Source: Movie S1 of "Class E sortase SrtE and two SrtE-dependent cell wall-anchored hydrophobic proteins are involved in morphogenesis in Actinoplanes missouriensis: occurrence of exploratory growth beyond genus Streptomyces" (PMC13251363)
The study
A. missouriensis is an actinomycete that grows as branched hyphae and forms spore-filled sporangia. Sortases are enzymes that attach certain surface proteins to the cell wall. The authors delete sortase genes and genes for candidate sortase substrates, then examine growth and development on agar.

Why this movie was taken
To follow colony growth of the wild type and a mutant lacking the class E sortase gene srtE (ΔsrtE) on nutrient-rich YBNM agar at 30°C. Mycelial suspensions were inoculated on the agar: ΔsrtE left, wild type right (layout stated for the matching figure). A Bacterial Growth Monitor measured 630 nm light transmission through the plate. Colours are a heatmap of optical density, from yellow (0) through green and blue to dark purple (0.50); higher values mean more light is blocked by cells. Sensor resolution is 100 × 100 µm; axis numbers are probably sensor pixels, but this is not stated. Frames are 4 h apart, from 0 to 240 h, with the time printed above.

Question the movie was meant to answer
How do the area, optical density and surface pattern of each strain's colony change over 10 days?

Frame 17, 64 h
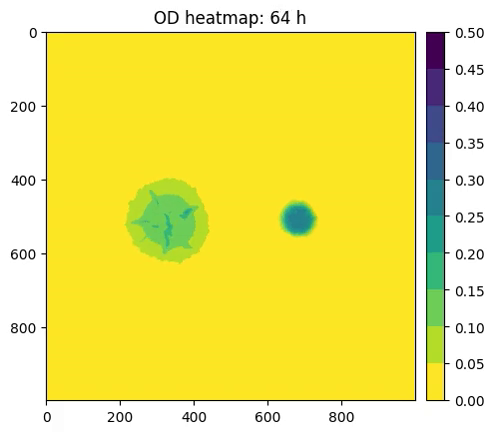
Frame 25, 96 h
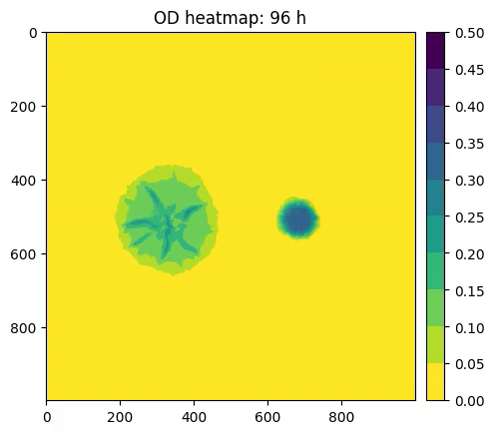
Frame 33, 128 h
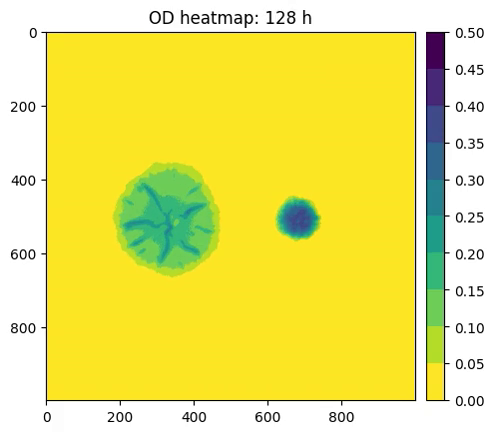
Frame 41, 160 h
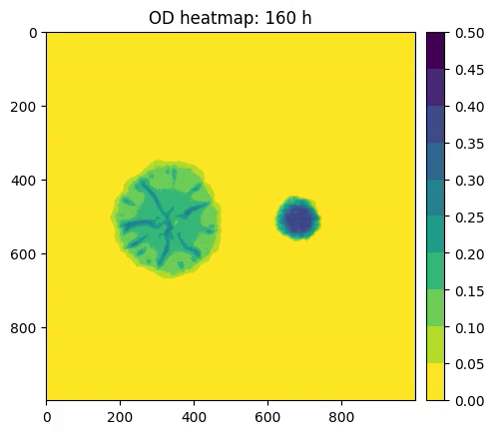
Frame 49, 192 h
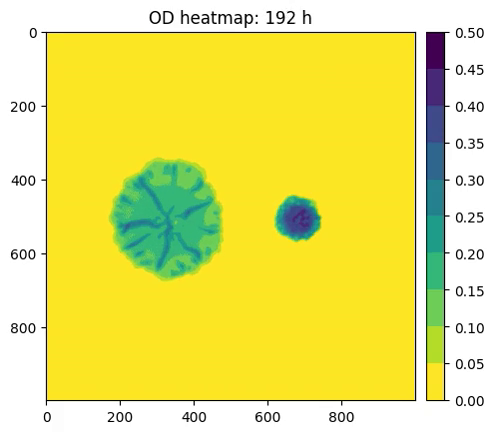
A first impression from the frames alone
Radial ridges stay in place while new ones are inserted in the widening gaps. Projections seen from about 36–40 h sharpen into spokes that keep their positions to 240 h. New spokes and short outer ridges arise between them as the circumference grows, keeping spacing roughly similar (about 5–7 mm on the assumed scale). This fits buckling of a cohesive growing sheet with a preferred fold spacing, and the fixed crests suggest folds are reinforced once formed. The denser wild-type colony forms none, so high density alone does not cause ridging.

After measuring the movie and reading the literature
Spreading bacterial sheet adds folds as it widens
In one colony of a mutant soil bacterium that spreads as a loosely attached sheet, radial folds stay where they formed and new ones appear between them as the edge lengthens, much as in other bacterial films that are thought to buckle under their own growth.

First, what cannot be tested here. No record shows stress, thickness or sheet movement, there is one colony and no second movie, and spacing against agar stiffness was not measurable. The cause of the ridges is therefore inferred.

The observation itself holds. ΔsrtE carries radial lines of higher optical density that stay put sideways: 15 of 16 crossings at 6-10 mm from the centre persist to 240 h, and 10 of 11 at 12 mm from 144 h; the outermost are less stable (10 of 15 at 14 mm). Inner lines drift at most 0.18 mm from 96 to 240 h, under one movie pixel. Movement along the radius could not be measured.

New lines do appear between old ones. At 240 h there are 6 at 4-8 mm, 8 at 10 mm, 11 at 12 mm and about 18 at 14 mm, roughly in proportion to radius. Of 15 lines that begin between existing neighbours, 12 begin mid-gap and 10 in one of the three widest gaps; 5 do not. Spacing is more even than chance but ranges from 4 to 9 mm, so a fixed spacing is not shown.

The lines are real folds: Fig 5B matches them to raised folds in a photograph, Fig S8A shows them standing, and in Fig S10B a mutant sheet floats off whole with its folds visible. A cohesive, weakly attached sheet that folds is thus seen. That growth compresses it sideways is the best explanation, by analogy. Reinforcement of folds is not shown.

One part of the first reading is wrong. The wild type wrinkles too, finely, as the text and Fig 3A say; the movie cannot resolve it. The contrast cannot be used to argue about density.

At the rim, the lowest density contour arrives early at 19 of 20 inner ridge crossings, but at 7 of 11 at 12 mm and not significantly at 14 mm. It may be a threshold effect. Outer ridges tend to sit in lagging edge (15 of 18), inner ones do not (12 of 20).

Both colonies slow together near 96 h, with an area then far above the paper's day-4 value and no such break in its curve. The cause is unknown; timings and late spacing need care.

The paper names wrinkles and buckles without, where I read, counting or tracking them. The rule is known from Vibrio cholerae, where radial wrinkle number rises linearly with radius (PMC6453567). What is left is one counted example in a mycelial bacterium. Fold spacing on agars of different stiffness, with beads to follow the sheet, would decide the cause.

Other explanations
1. Flat, denser sectors from uneven inoculum, without folding: 0.07 as whole explanation; AGAINST, raised folds in Fig 5B and S8A. As the seed that places early folds: about 0.35; FOR, front early at 19 of 20 crossings at r 6-10 mm; AGAINST, 7 of 11 at 12 mm, no significant lead at 14 mm, and a higher OD at the rim alone shifts a threshold contour outward.
2. Seams where lobes of the margin meet, mainly for late outer ridges: 0.18; FOR, Fig 5B folds run to clefts and the edge lags at 15 of 18 outer ridges at 192 h; AGAINST, early ridges lead, and 12 of 20 inner crossings lagging is near chance.
3. Drying or shrinkage of agar as main cause: 0.05; FOR, both colonies slow together at 96 h; AGAINST, ridges appear before that and recur on other plates and at three agar strengths.
4. Display artefact, drift or repeated frames: 0.02; AGAINST, all 60 frame-to-frame differences are 0.12 grey levels or more, centre moves about 2 px in total.

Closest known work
Nearest, PMC6453567 (opened, passages): V. cholerae biofilms on agar; radial wrinkles or blisters, N linear in r, constant wavelength, bifurcation, tangential compression, spacing falls with agar concentration. Same: radial folds, N about proportional to r. Differs: mycelial actinomycete, coarser and less regular spacing (4-9 mm), new folds start mostly as separate lines. Left as new: the count and persistence in one colony of this organism.
PMC8579398 (opened, passages): E. coli radial wrinkles becoming delaminated buckles, depending on agar water. Same fold type; insertion rule not compared.
PMC9208754 (opened, passages): P. aeruginosa under flow; low adhesion allows buckling-delamination and stable channels. Same weak adhesion; confined flow cell.
PMC5207766 (opened, keyword passages): Streptomyces exploration; passages returned say nothing on ridge spacing.
PMC11005364 (not opened), PMC8157956 (not opened): exploration in S. venezuelae; fractal wrinkling of V. cholerae pellicles.

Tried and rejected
Radial scaling test for outward transport: control worked (1.10), real fits scattered 0.99-1.09, so slow radial slide is not excluded. Wild-type ridge filter: swamped by the dome-shaped OD profile, so no negative can be drawn. Constant spacing: rejected, it varies twofold. First insertion test by angle confused bent old ridges with new ones; replaced by outward linking. Every fold turning from leading tongue to cleft: not supported for inner ridges. Inward lengthening of ridges: bound up with OD steps, not claimed. Ridge onset before about 48 h near the centre: unreliable, the filter also picks up the dome.

